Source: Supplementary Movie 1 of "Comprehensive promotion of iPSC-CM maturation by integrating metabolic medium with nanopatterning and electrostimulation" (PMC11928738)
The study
The authors differentiate human induced pluripotent stem cells into ventricular-like heart muscle cells and test how culture medium, a nanopatterned surface and electrical stimulation, added stepwise, affect them.

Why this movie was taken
It shows the four experimental groups side by side on day 42 of differentiation. Top left, B27: standard control medium. Top right, MM: fatty-acid-enriched, higher-calcium maturation medium from day 21. Bottom left, MM+NP: the same medium on a nanopatterned coverslip (parallel grooves and ridges, each 800 nm wide). Bottom right, MM+NP+ES: as MM+NP, plus 2 Hz electric field stimulation (2 ms pulses, 8 V) from day 28. The dashed line in the two lower labels marks the groove direction. Images look like transmitted light; no fluorescent marker is mentioned. Scale bar 200 µm. No clock is printed; frame interval, iPSC line (three were used) and whether the stimulator was on during filming are not stated for this movie.

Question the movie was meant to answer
How do the cell layers look and move in each of the four conditions, and do they differ?

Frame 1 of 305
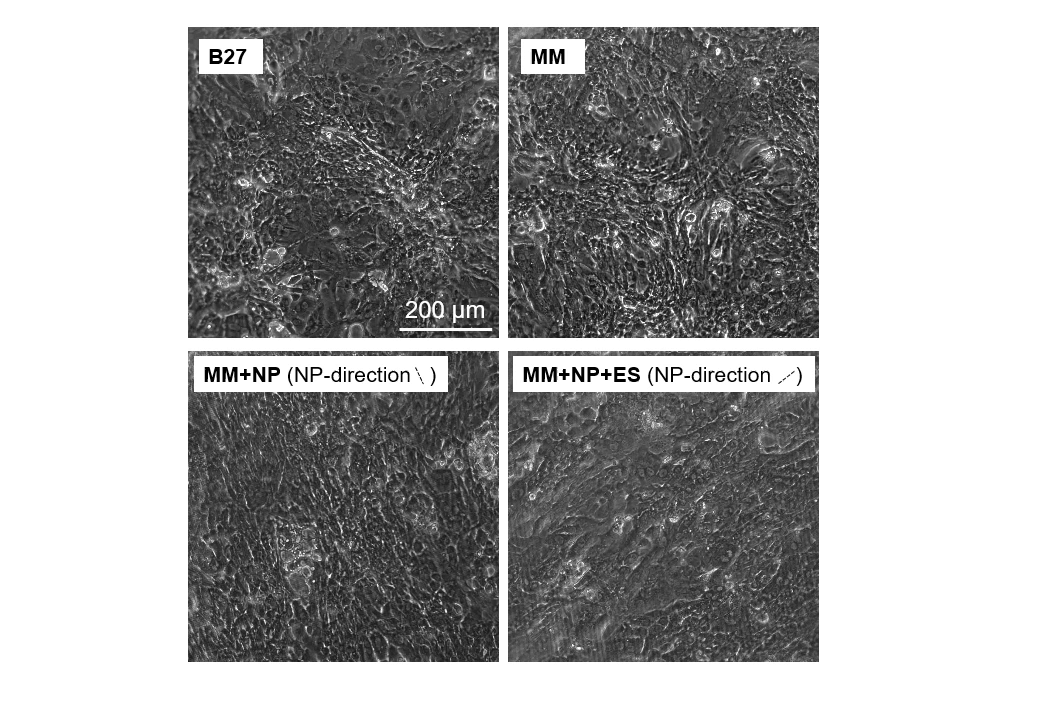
These are confluent sheets of ventricular-like heart muscle cells made from human iPSCs, at day 42. In such cells, an action potential opens L-type calcium channels, the entering calcium releases more from the sarcoplasmic reticulum, and myofibrils shorten until calcium is pumped away. Gap junctions pass the excitation between neighbours, so a well-coupled sheet should twitch almost together, either from its own pacemaking or at an imposed rate. The experiment asks whether fatty-acid fuel with more calcium, a grooved substrate and 2 Hz pacing each change the sheet's architecture and beating.

All four sheets are essentially continuous, with a few rounded cells or clumps on top that are probably dead or loosely attached. In B27 and MM, cells follow only local order: strands and swirls run in different directions beside patches of polygonal, flat cells, so their shortening would probably pull along many axes. In MM+NP, most cells lie elongated along the grooves, as expected if adhesions and actin follow the ridges. The MM+NP+ES sheet also leans along its groove axis, less uniformly, and looks flatter with fainter cell borders, though focus could contribute. A single frame cannot show whether any sheet is contracting or relaxed.

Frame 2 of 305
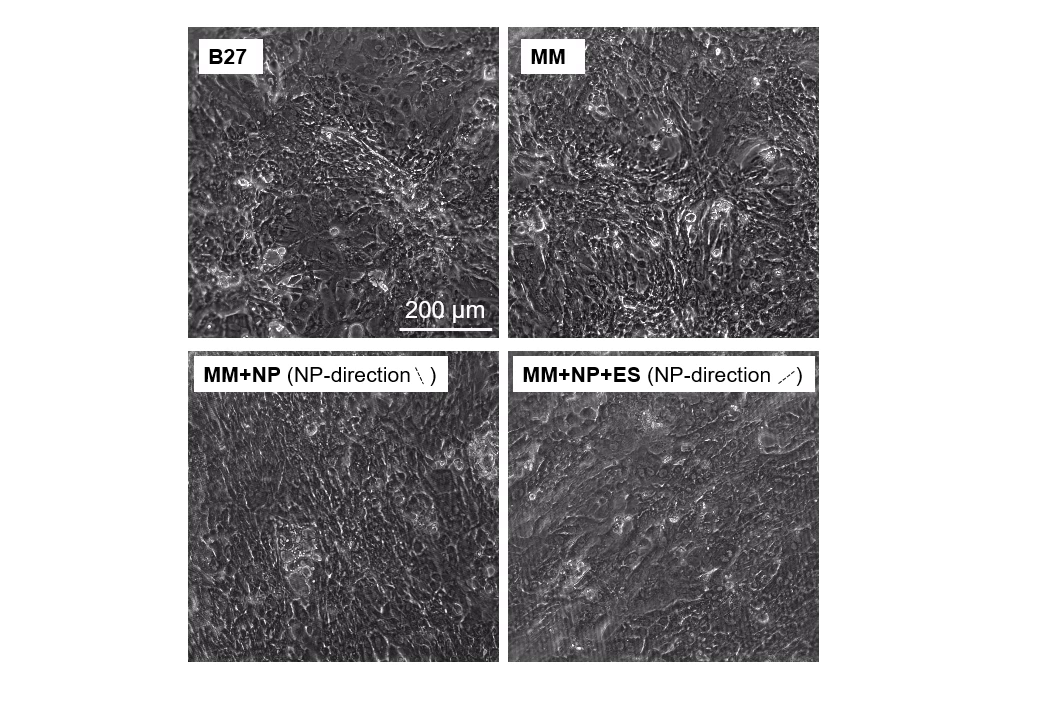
The cells in all four sheets move by less than about 0.1 µm on average, so this single step shows no clear stroke. That stillness does not show that they are in diastole. Muscle cells also slow down near the height of a contraction, when calcium is still raised and crossbridges are holding tension against the stiff substrate, and one short step cannot separate a held contraction from rest.

B27 and MM+NP+ES cells shift slightly more than those in MM and MM+NP, but too little to read a direction. If a beat is in progress, neighbouring cells should move together over the next frames and then return.

Many cells in the MM+NP+ES sheet show crisp oval outlines, probably nuclei, within broad, thin bodies. That makes true flattening more likely than I first allowed, and defocus less likely as the sole cause of the faint borders.

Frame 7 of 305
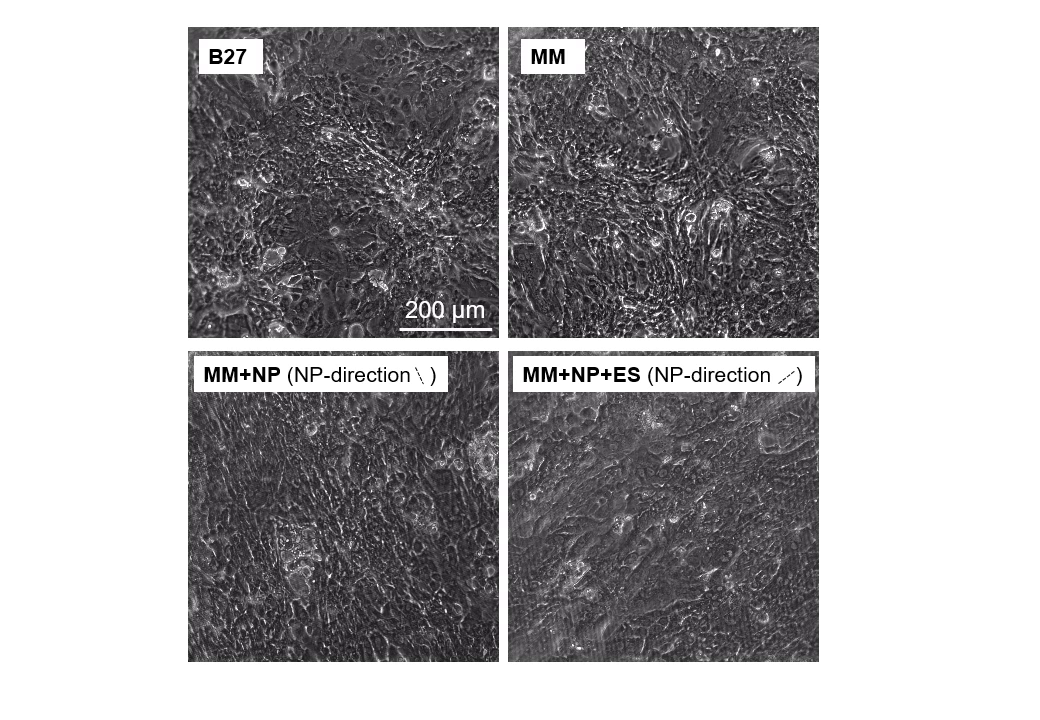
The B27 sheet is completing a contraction, while MM has begun to relax from one. B27 cells shift by about 0.5 µm on average in this short interval, slowing toward the end, as expected when most crossbridges are pulling and the sheet nears its shortest state. The round cell in the flat patch hardly moves, because the stroke is local: thick strands shorten and stretch or drag their neighbours, while well-anchored cells stay put.

MM cells move a similar distance in the opposite sense, back toward rest, as calcium is cleared. MM+NP+ES cells pass the peak of a stroke and start to lengthen again. Only the MM+NP sheet is quiet, its cells almost stationary along the grooves, so it is in diastole.

The motion is smaller than a cell's width and easily missed by eye. If filming was near ordinary video rate, which is a guess, these frames cover only about 0.2 s, part of a single beat.

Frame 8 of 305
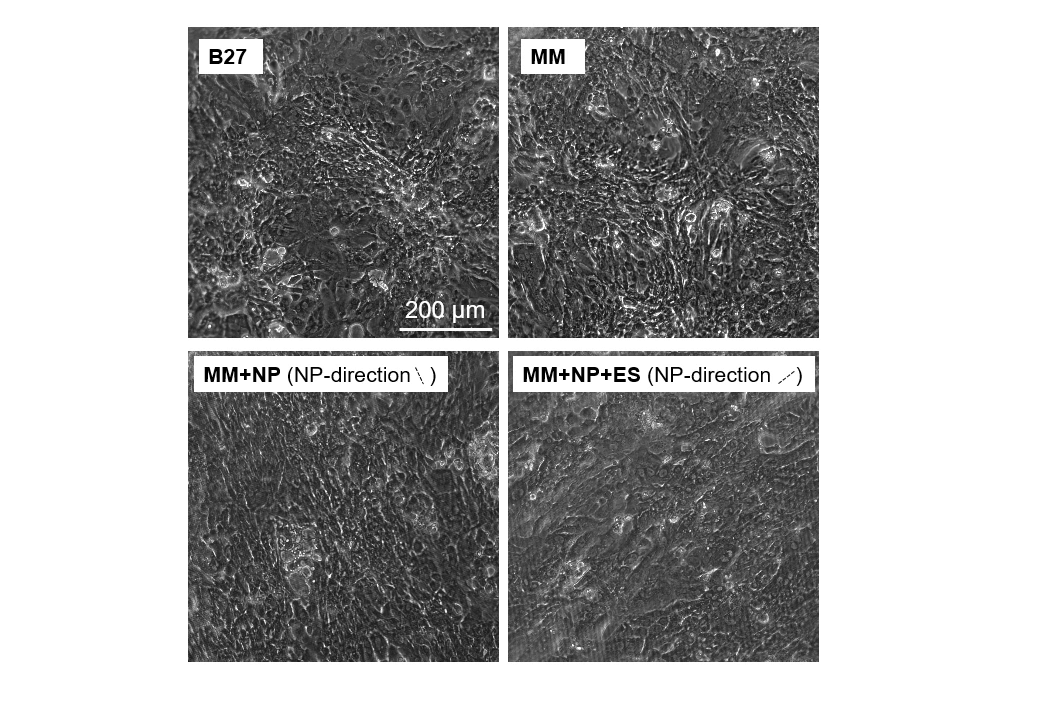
The four sheets are in different phases of their beats. B27 cells barely move over this step, yet they remain displaced from their resting places by almost 1 µm on average, so they are near peak contraction, with tension held rather than absent. Fine lines in the thin cells of the flat patch fit this loaded state: stronger strands are probably puckering thin, weakly contractile neighbours.

MM cells continue to relax as calcium is pumped back into the sarcoplasmic reticulum and crossbridges detach. MM+NP+ES cells relax too, and quickly for one step. MM+NP cells stay at rest, aligned along the grooves.

Separate cultures share no gap junctions, so each sheet can follow its own pacemaker or stimulus, and their differing phases here are expected.

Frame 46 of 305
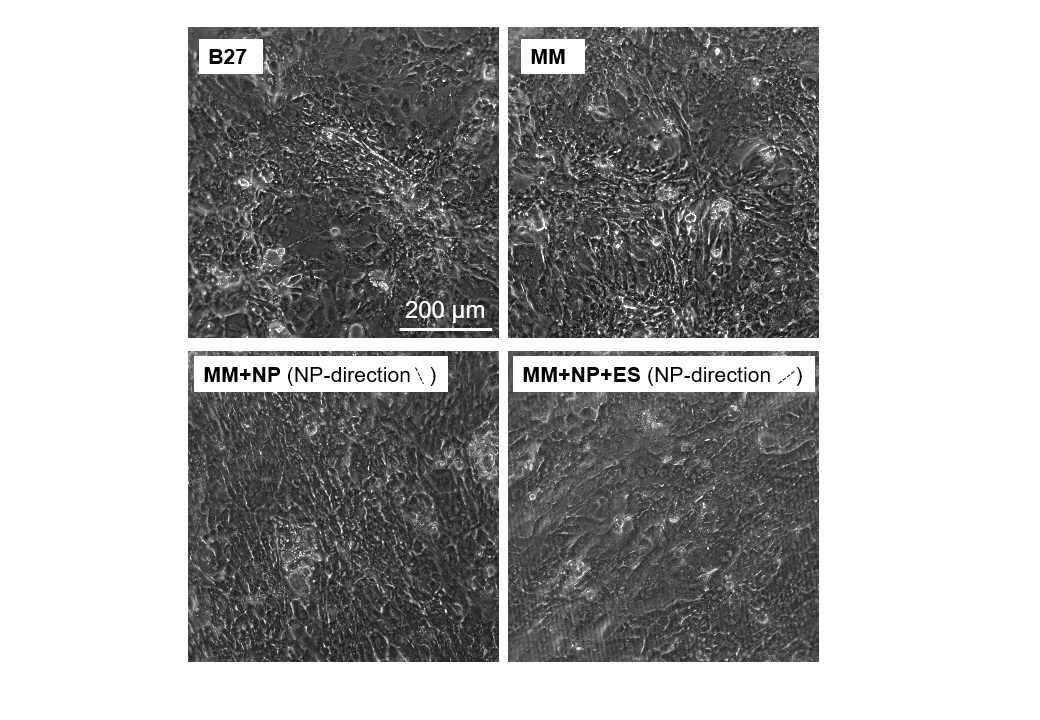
The MM+NP+ES sheet beats repeatedly while the other three settle into diastole. Its cells contract at about frames 15, 30 and 45, so strokes come some 15 frames apart. At ordinary video rate, a guess, that is half a second, which matches the 2 Hz stimulation and suggests that pulses were on and captured. Successive strokes are not identical: average movement is slightly smaller near frame 19 (0.63 µm) than near 34 (0.71 µm), and some patches differ much more. That looks like mechanical alternans, in which calcium release has probably not fully recovered before the next beat.

MM relaxes first, half by about frame 10, and B27 by about frame 17. Both then rest to the end. In B27 the lines in the thin cells fade and the flat patch smooths as the strands unload it, which identifies the lined state as systole. MM+NP cells rest throughout, in line with the grooves.

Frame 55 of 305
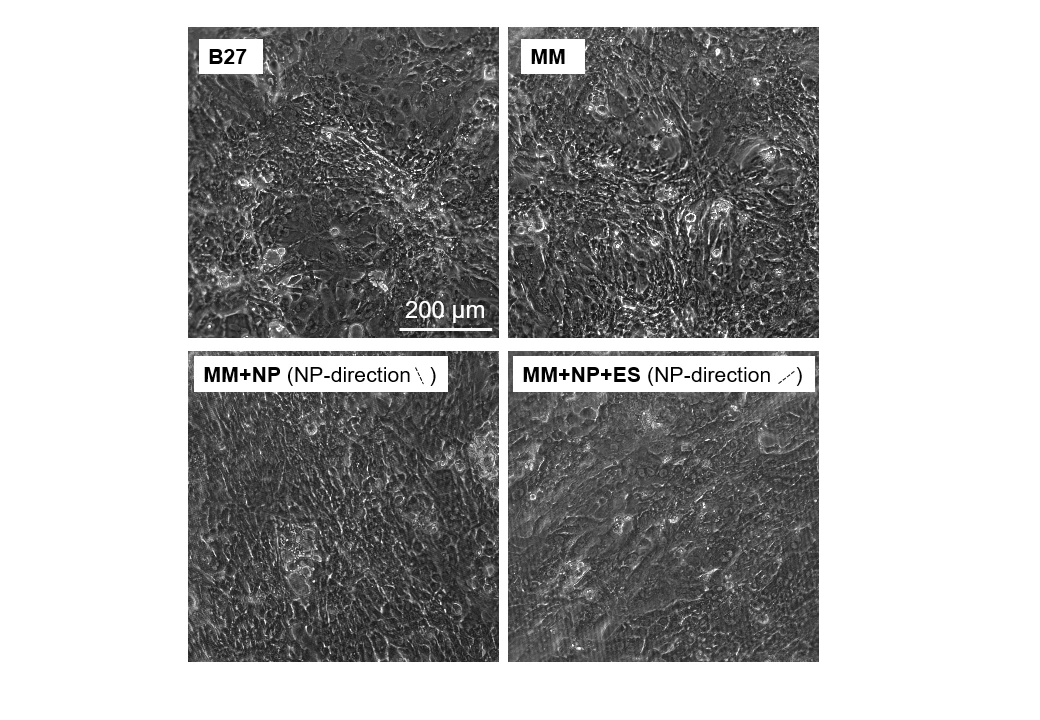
Three sheets begin to contract within a few frames of each other. MM+NP leads at about frame 49, then MM near 51 and B27 near 53. Each starts abruptly from rest, as expected when an action potential opens calcium channels and gap junctions carry it through the sheet. By the end MM and MM+NP cells have shifted about 1 µm on average and B27 cells about half that. The near coincidence is chance or independent pacemaking, because separate cultures are not coupled.

MM+NP cells move mainly along the grooves, so their aligned myofibrils give the stroke a preferred axis. In B27 and MM, strands pull in many directions. In B27, faint lines start to appear in the flat patch as the strands load it.

MM+NP+ES cells pass the height of another stroke near frame 49 and are half relaxed by the end, keeping their faster rhythm.

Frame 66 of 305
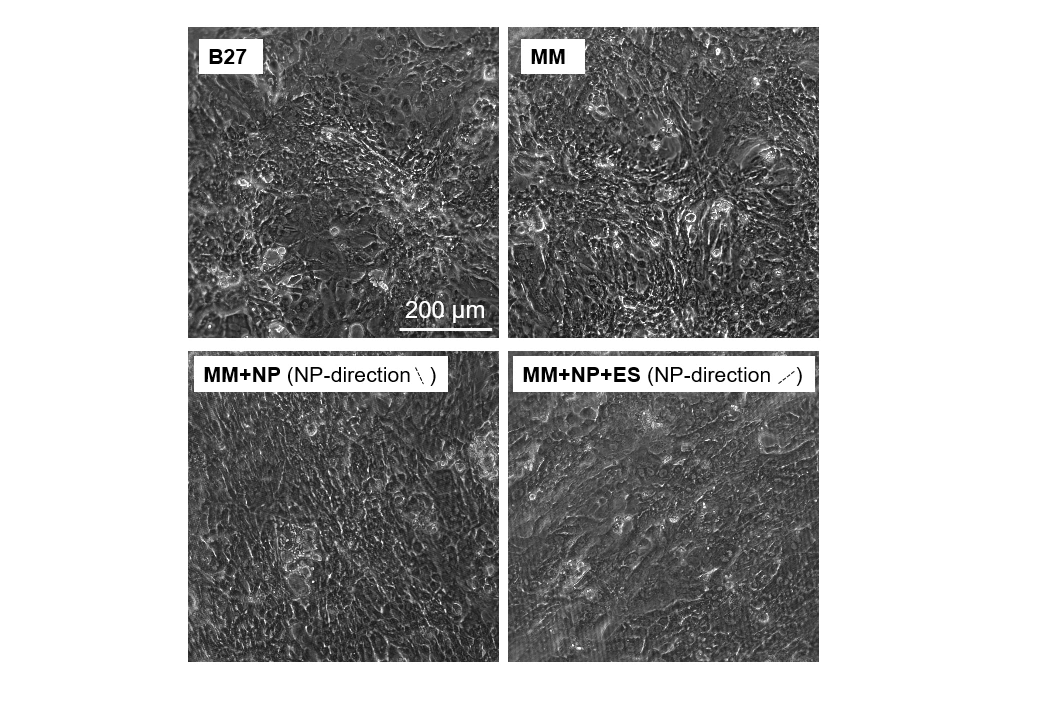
B27, MM and MM+NP all reach peak contraction near frames 60 to 62 and then begin to relax. At the peak, the more mobile tenth of each sheet lies about 1.8 µm from rest in B27 and about 2.5 µm in MM and MM+NP. Other patches hardly move, including the round cell in B27. In other hiPSC cardiomyocyte monolayers, rigid surfaces likewise produce uneven regional contraction (PMC9299844), because cells pull against a substrate they cannot deform and against neighbours that pull differently.

In B27, the thin cells beside the flat patch show clear lines at the peak and still at the end, so strands are loading them. MM+NP cells again move mostly along the grooves.

MM+NP+ES cells finish relaxing near frame 58, contract again near 61 and peak near 65. They reach only a brief rest between strokes, unlike the long pauses of the other sheets.

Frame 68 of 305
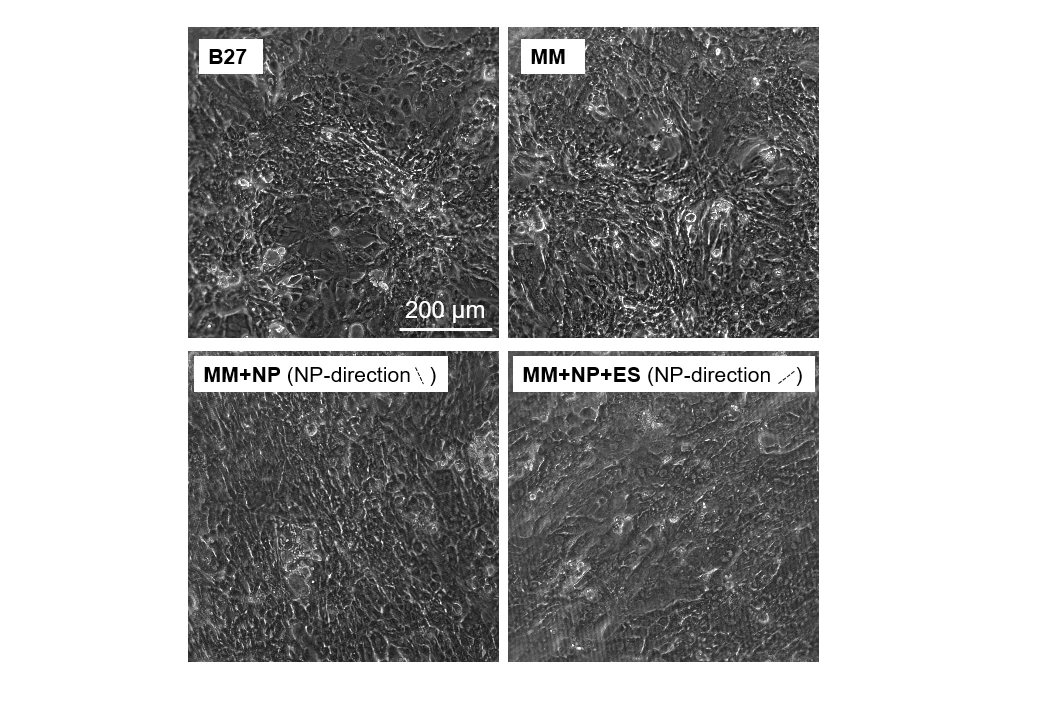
All four sheets are relaxing. Over these two steps their cells move only 0.2 to 0.4 µm on average, but the movement runs back along the path of the preceding stroke, so it is mechanical rather than random. Calcium is probably falling as the sarcoplasmic reticulum takes it up, and crossbridges are detaching faster than new ones form.

B27 and MM+NP cells move a little further than those in MM, which lengthens slowly at this stage. In B27 the thin cells still show their lines, because the strands remain well loaded. The small travel makes this phase easy to mistake for stillness.

MM+NP+ES cells have just passed their peak and also lengthen. The four cultures share no gap junctions, so relaxing together is a coincidence of their different rhythms and not coupling.

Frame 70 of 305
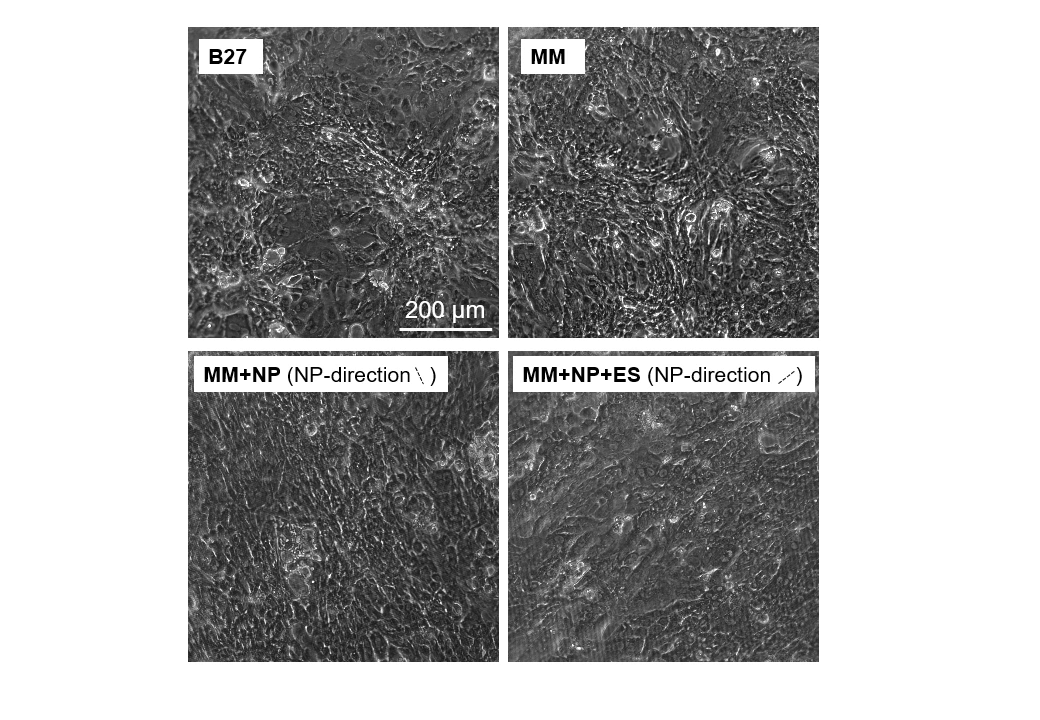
The B27 sheet relaxes faster than before, approaching the steep phase of lengthening. Its cells move about 0.4 µm on average back toward rest over two steps. The oblique strand unloads its neighbours, and the lines in the flat patch fade, leaving the fine process from the round cell toward the neighbouring clump easier to see. Falling calcium and net detachment of crossbridges would produce this, and anchored landmarks such as the round cell would hardly shift.

MM and MM+NP cells also keep relaxing, but more slowly, and remain well displaced from rest. Their contractions therefore outlast the one in B27. Slower calcium removal or longer action potentials could explain that, though neither is measured here.

MM+NP+ES cells lengthen quickly, losing about a quarter of their displacement, as expected if they must relax before another stroke roughly 15 frames after the last.

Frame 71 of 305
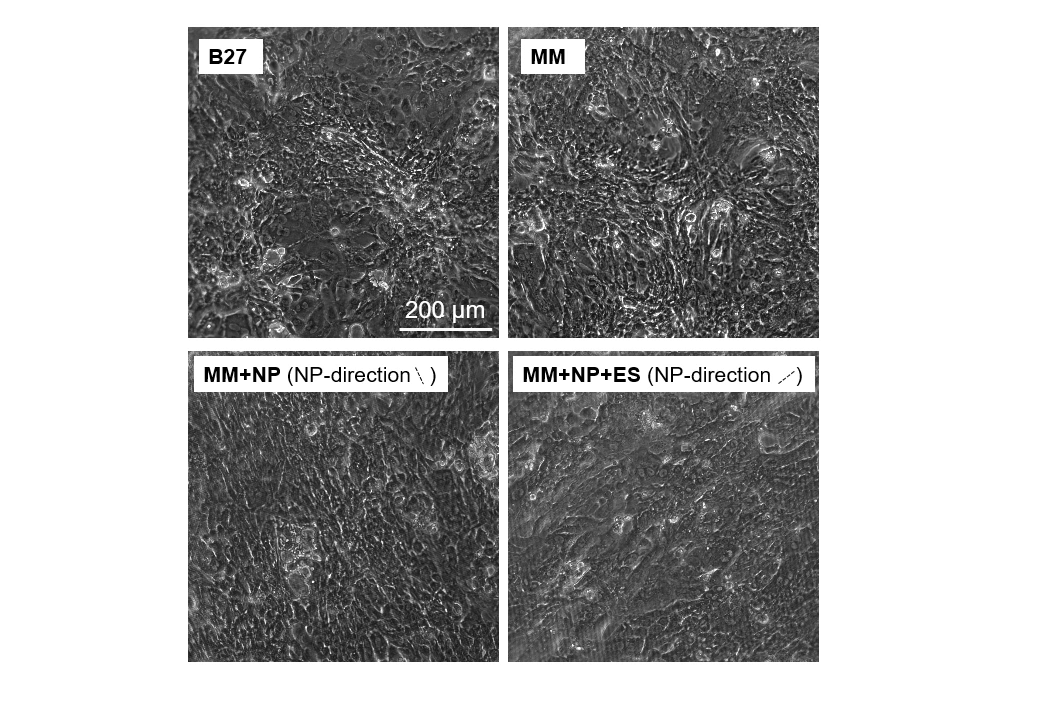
The B27 sheet is in rapid relaxation and passes roughly half of its return in this step. Mean displacement falls from about 0.66 to 0.50 µm, so the strands are unloading quickly as crossbridges detach. The flat patch is smooth, the fine process still runs from its round cell toward the neighbouring clump, and the round cell stays in place because it sits where little of the stroke reaches.

MM and MM+NP cells lengthen more gently and are still strongly displaced. MM+NP+ES cells lose more than a quarter of their remaining displacement and near the end of their relaxation.

All four sheets therefore continue to relax, but at different speeds, with B27 ahead of the two slower sheets in maturation medium.

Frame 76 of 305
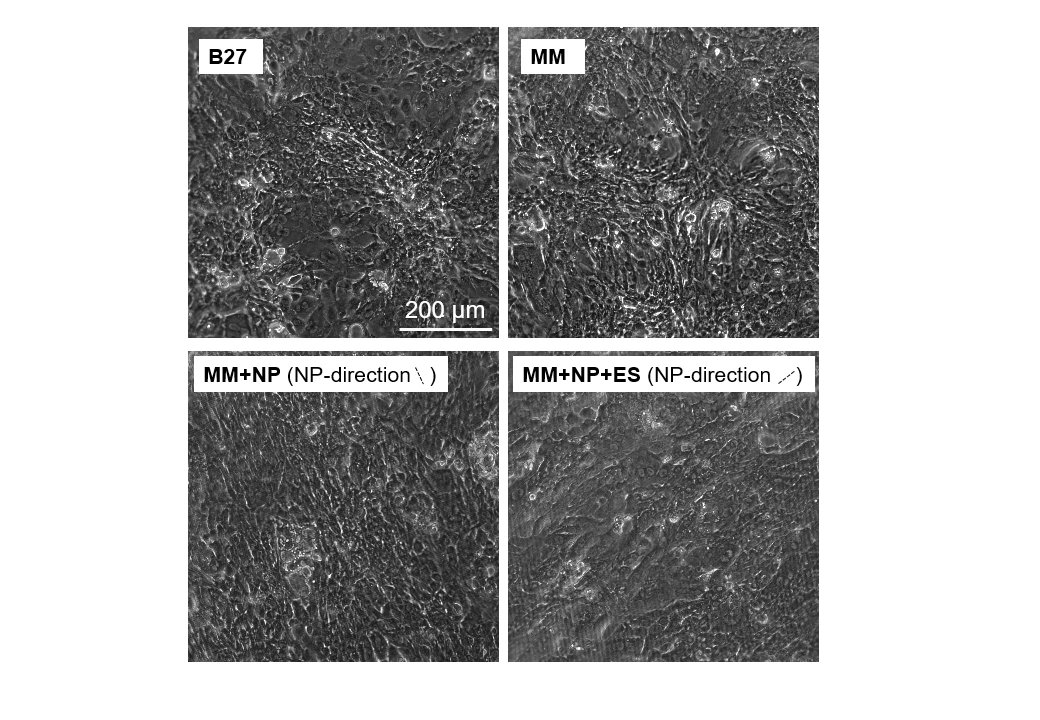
B27 nearly completes its relaxation, while MM and MM+NP pass the middle of theirs. B27 cells end within 0.2 µm of rest on average, with the patch smooth and the strand unloaded. MM and MM+NP cells return by about half of their remaining displacement. Their contractions stay above half height for about 21 and 24 frames, against 17 in B27, so the two sheets in maturation medium hold tension longer. Longer action potentials or slower calcium uptake are possible reasons, neither of them measured.

MM+NP cells return mainly along the grooves, as they came.

MM+NP+ES cells do something different: they reach their shortest displacement near frame 73 and start a new contraction by about 75. Their next beat begins while the others are still finishing one, which fits an imposed faster rate better than the same slow pacemaking.

